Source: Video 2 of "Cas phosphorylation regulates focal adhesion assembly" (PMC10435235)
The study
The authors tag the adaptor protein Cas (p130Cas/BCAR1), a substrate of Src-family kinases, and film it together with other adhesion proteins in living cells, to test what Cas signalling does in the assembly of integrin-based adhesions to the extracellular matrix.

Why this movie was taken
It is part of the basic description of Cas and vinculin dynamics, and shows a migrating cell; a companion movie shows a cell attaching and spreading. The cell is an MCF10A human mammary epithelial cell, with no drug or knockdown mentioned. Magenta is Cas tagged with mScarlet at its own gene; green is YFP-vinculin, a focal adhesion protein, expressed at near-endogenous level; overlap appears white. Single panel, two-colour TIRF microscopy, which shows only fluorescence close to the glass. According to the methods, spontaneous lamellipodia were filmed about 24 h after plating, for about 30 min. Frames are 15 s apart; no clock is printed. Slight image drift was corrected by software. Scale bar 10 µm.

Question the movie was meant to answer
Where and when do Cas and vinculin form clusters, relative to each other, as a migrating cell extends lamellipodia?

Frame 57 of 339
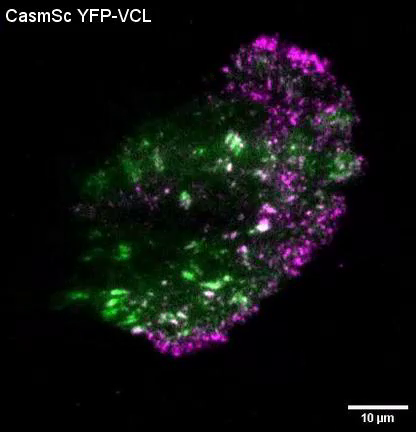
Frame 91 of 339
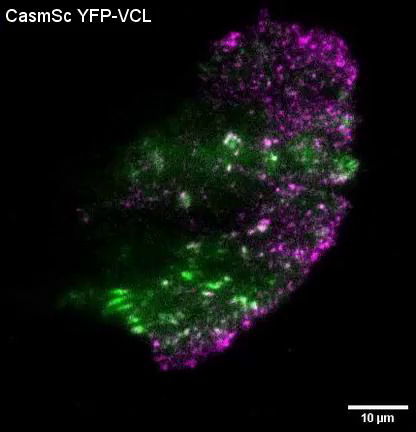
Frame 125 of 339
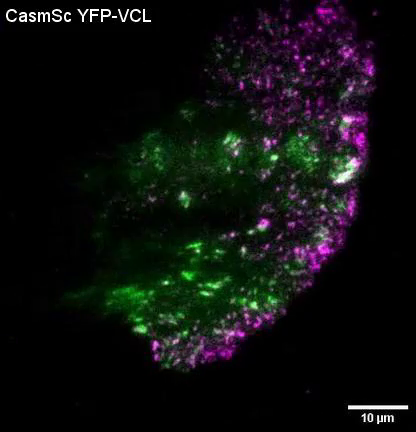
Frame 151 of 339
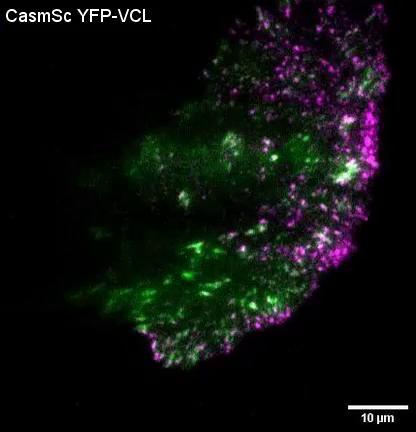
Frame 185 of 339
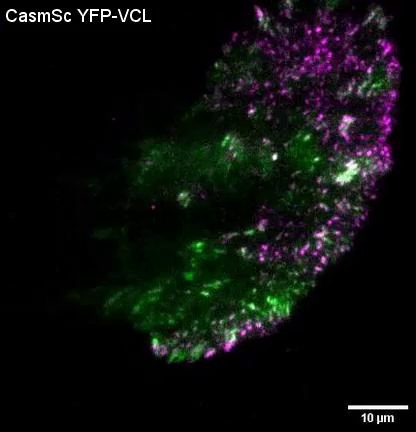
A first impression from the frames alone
Vinculin-rich and Cas-rich territories form parallel lanes that stay put while the edge advances. Frames: from about frame 48 the front alternates along its length between Cas-dominated and vinculin-dominated sectors. Each sector keeps its lateral position for about 15 min as the edge moves out. The bulge's vinculin sector lines up with the round haze and the hazy cell-body band behind it. A dark lane runs forward from the rear, with Cas puncta along it, and the edge is notched near its front end around frames 77-96. Inference: this could be a lateral memory, such as cytosol-rich lanes, membrane folds or actomyosin cables that bias which contacts mature. If so, composition depends on sector as well as contact age. Serious alternative: TIRF fringes differ with wavelength and could give straight, field-fixed, complementary bands. The early Cas rim crossed the later vinculin sectors, which argues against a pure fringe effect. A boundary between two touching cells is a further alternative.

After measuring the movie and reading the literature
Vinculin "lanes" are probably uneven lighting
The steady green and magenta lanes in this one crawling cell are in the pixels, but green brightness jumped in straight horizontal bands in two brief episodes here and one in another cell, so uneven laser lighting is the likeliest, though unproven, cause of the lanes.

What cannot be tested comes first. No flat-field image exists, so the cause of the standing lanes is inferred. The one indirect test of a camera-fixed pattern was mildly negative: padding suggests a 7 px registration shift, yet the bands stayed within about 2 px of the specimen.

The lanes themselves are real pixels in this one cell. Near-horizontal ratio bands cross it, and row-like binning explains 38-45% of ratio variance in five of five time blocks. The youngest rim keeps its profile early to late (r=0.65) and mid to late (r=0.85) as the edge advances. The file repeats images about fourfold and covers about 20 minutes. The further claim, that front sectors continue rear bands, is weak: they match only after a scanned 10 degree tilt.

If lanes were territories of adhesion composition, they should change contact by contact over minutes. In two episodes (frames 9-17 and 124-137) the green image instead changes in straight bands across the whole cell. At frame 133 adhesions and haze change together (r=0.98), as do left and right halves (r=0.95); red shows no such bands. Vinculin cannot rearrange like that in 15 s, but excitation can (inference). One unrelated cell of five other panels measured shows the same green-only horizontal bands (Video 8, fibronectin). Stationary-spot TIRF is known to give fringes, streaks and shadows.

The first reader argued that an early Cas rim crossed later vinculin sectors. That rim was already modulated in the same places, on a more Cas-rich baseline. Ordinary maturation multiplied by a banded green field would look like sectors (inference).

Several results go against this. Red has a standing row pattern as large as green (SD 0.61 and 0.65) but no banded flicker. The flicker is smaller than the standing ratio variation (0.14-0.41 versus 0.87), and its match to the lanes swings from 0.78 to -0.68, with values near zero at frames 17 and 124. The rear lane, dark in both colours, may be largely cell shape. So lighting is shown to be uneven and unstable in green; that it is the main cause of the lanes is about 75% likely, cell shape 15%, lateral memory 8%.

The paper uses this movie only to show Cas before vinculin, and the text and figures opened mention no lanes or flat-fielding. Its timing measure normalises each region, so steady bands should matter little (inference). Verdict: real pattern, probably uneven illumination, low biological interest.

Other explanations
1. Cell shape (basal membrane height, folds, cell body) makes the lanes. For: the rear lane is about 10-fold dim in green, low in both colours, and did not follow the apparent registration shift; rear and front differ. Against: cannot give green-only full-width row changes in 15 s. About 15% as main cause; a likely contributor in the rear. Untested: no membrane or volume marker.
2. Biological lateral memory of adhesion composition. For: front profile persists (0.65-0.93), stays with the specimen, and red has its own standing pattern. Against: lies along the same axis as an instrumental pattern; already present in the youngest rim. About 8% as main cause. Untested: needs flat field.
3. Two touching cells: no boundary or paired edges seen by eye; not measured. About 2%.
4. Focus change near frames 9-13 and 133: may trigger the band shifts (inference), but alone should not give green-only alternating bands in both puncta and haze.

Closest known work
Nearest opened: PMC4550233 (passages), spinning-spot TIRF. Same: stationary-spot TIRF gives interference fringes plus streaks and shadows from cell structure. Differs: no two-colour adhesion ratios. Left as new: nothing in principle; only a caution that this movie's colour ratio is position-biased.
PMC10435235 (source, opened in passages): Cas precedes vinculin; no lateral lanes.
PMC8266394 (opened in passages): Cas-BCAR3 in lamellipodia; no lateral sectors in passages read.
PMC6639384 (opened in passages): adhesion protein dynamics depend on location and orientation to the edge; not stable parallel lanes.
PMC11236984 and PMC6704125 (abstracts only): fringes make TIRF fields uneven; scanning or flat-field removes them.

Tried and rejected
Drift test for camera-fixed bands: mildly against; stationary adhesions may dominate the profiles, and padding is unreadable before the cell reaches the top. Exact horizontal rear/front alignment: absent; only with a scanned tilt. Flicker versus gradient of standing green, as a small fringe shift predicts: |r| at most 0.16 in flicker episodes. Frame 133 flicker versus standing log green: 0.08 in one version, 0.30 in another. Video 1 frames 44 and 82 are local spreading; Video 8 COLI frame 85 is in both colours at opposite edges, as for a shift. Video 7 panel changes occur in both colours; Video 5 shows no banding. Video 7 DMSO failed on memory. Video 1 vertical haze and Video 8 COLI ratio patches were viewed, not counted.

